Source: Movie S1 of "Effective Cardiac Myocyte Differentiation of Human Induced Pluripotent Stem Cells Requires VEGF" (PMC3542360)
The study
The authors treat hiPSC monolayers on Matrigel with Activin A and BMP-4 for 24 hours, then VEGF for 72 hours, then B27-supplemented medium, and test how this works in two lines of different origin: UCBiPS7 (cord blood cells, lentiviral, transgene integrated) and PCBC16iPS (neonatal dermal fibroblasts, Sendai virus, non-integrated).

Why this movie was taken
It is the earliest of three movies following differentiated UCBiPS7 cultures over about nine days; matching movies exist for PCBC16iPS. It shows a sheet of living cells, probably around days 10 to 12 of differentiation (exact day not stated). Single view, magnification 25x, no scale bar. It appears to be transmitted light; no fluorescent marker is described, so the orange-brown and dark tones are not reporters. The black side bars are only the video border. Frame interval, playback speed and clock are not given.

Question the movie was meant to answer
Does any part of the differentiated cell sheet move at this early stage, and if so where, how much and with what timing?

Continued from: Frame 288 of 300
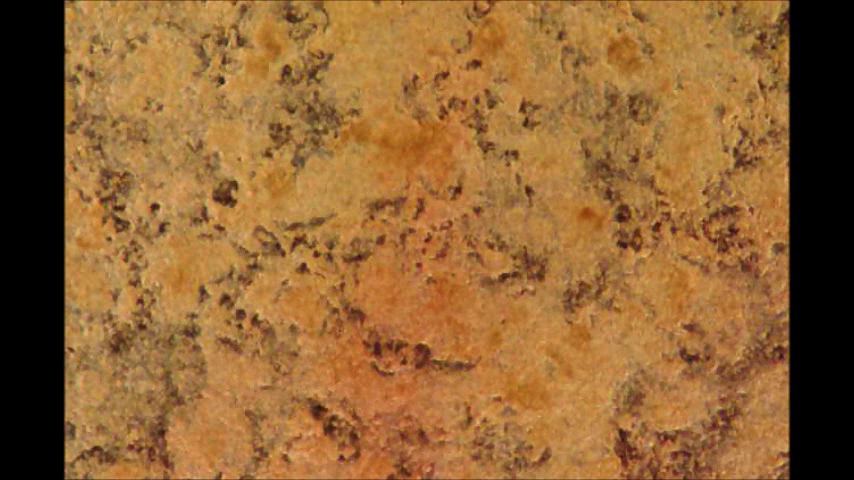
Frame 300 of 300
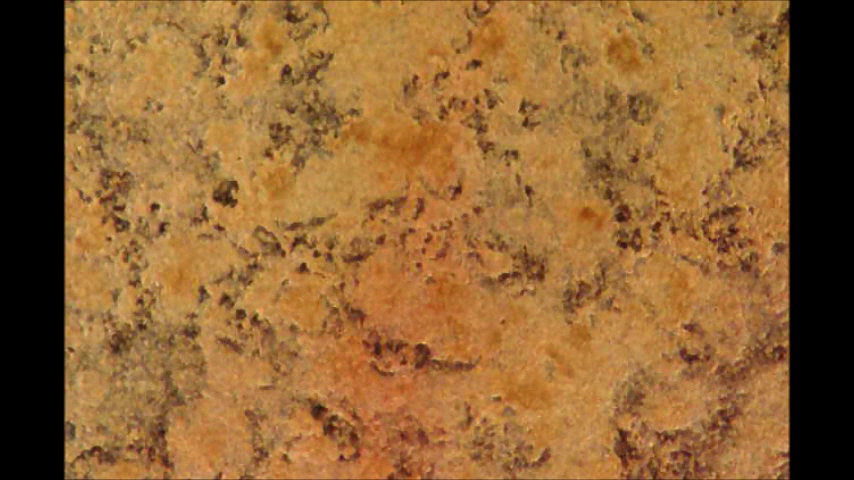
The sheet ends with one more beat in the compact-cluster territory. The compact dark cluster and the rounded body beside it reach their furthest displacement near frame 291 and are largely recoiled by the end, and the row of dark rounded cells follows near 295. The central opaque patch, the tailed chain, the strip beside the paired dark clusters and the body beyond the grey crowded patch are at rest. No cell visibly crawls or divides, and the clumps finish essentially in their starting arrangement.

The compact-cluster territory has therefore beaten five times about 65 frames apart, with the same internal order each time. The differentiated layer behaves as a patchwork: small islands of spontaneously active muscle, each with its own rate, in tissue that is passive or too weak to shift visibly. The movements stay within about three per cent of the compact cluster's width, so weaker beating elsewhere could be missed. One field cannot speak for the whole culture.

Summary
Activin A and BMP-4 push hiPSCs toward mesoderm, and VEGF and B27 then support cardiovascular progenitors. In other work, the resulting cardiomyocytes begin to beat once excitation releases calcium onto assembled sarcomeres and gap junctions let neighbours contract together. This sheet has reached that stage in places. Small islands within a continuous, uneven layer repeatedly shorten and recoil, while most of the tissue between them does not measurably move. At least six territories beat. They centre on the compact dark cluster with the rounded opaque body beside it, a second rounded body near the branched clumps, a third beyond the grey crowded patch, the strip beside the paired dark clusters, the central opaque patch with nearby smooth tissue, and the tailed chain of dark cells. Together they cover roughly an eighth of the field. The movements are tiny, about one to three per cent of the compact cluster's width, so the layout looks fixed in still frames. No cell visibly crawled or divided.

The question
Parts of this sheet move rhythmically. The interval is about 60 to 63 frames in the strip beside the paired clusters and near the branched clumps, 65 around the compact cluster, 66 beyond the grey patch, 72 at the tailed chain and nearly 80 in the central patch. Each contraction lasts about 8 to 12 frames, or 13 to 14 in the strip. At ordinary video rate, which is not stated, that would be a beat every 2 to 2.7 seconds, each lasting 0.3 to 0.5 seconds. Timing is ordered within territories: granular cells beyond the compact cluster lead the cluster and rounded body by eight or nine frames in all five beats, and tissue near the central patch leads it by about ten. Between territories the order slips, so most of them are probably independent pacemakers. The territory beyond the grey patch runs so close in rate to the compact cluster that their independence is less certain. The whole field also slides slightly in the first 11 frames, which is not contraction. Without a voltage, calcium or cell marker, the movie cannot show what starts each beat or which cells are muscle.

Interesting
First, one island overtakes another: the body near the branched clumps trails the compact-cluster body by about five frames at first and leads it by several at the end. I am confident of the slip. Poor gap-junction coupling or non-muscle tissue between them could explain it. Calcium imaging followed by troponin, connexin 43 and vimentin staining would help decide.

Second, activity takes eight or nine frames to cross about a quarter of the field in the compact-cluster territory. Unless the field is far wider than expected, this is much slower than the 9 to 11 centimetres per second measured in paced control hiPSC-cardiomyocyte monolayers (PMC7844414). It may be a slow wave, or one group triggering another after a delay. I am confident of the delay and unsure of its cause. Voltage mapping while pacing one side would test it.

Third, several islands centre on rounded or opaque thickenings, though the small dense spot and densely granular patch stay still. Thickening may therefore help cardiomyocytes couple and sum their force, but does not guarantee beating. Confidence is moderate. Filming the same positions daily, then staining for troponin, would test this and show whether the islands merge into one rhythm. A later movie of this line shows most of its field moving together, but in a different field.

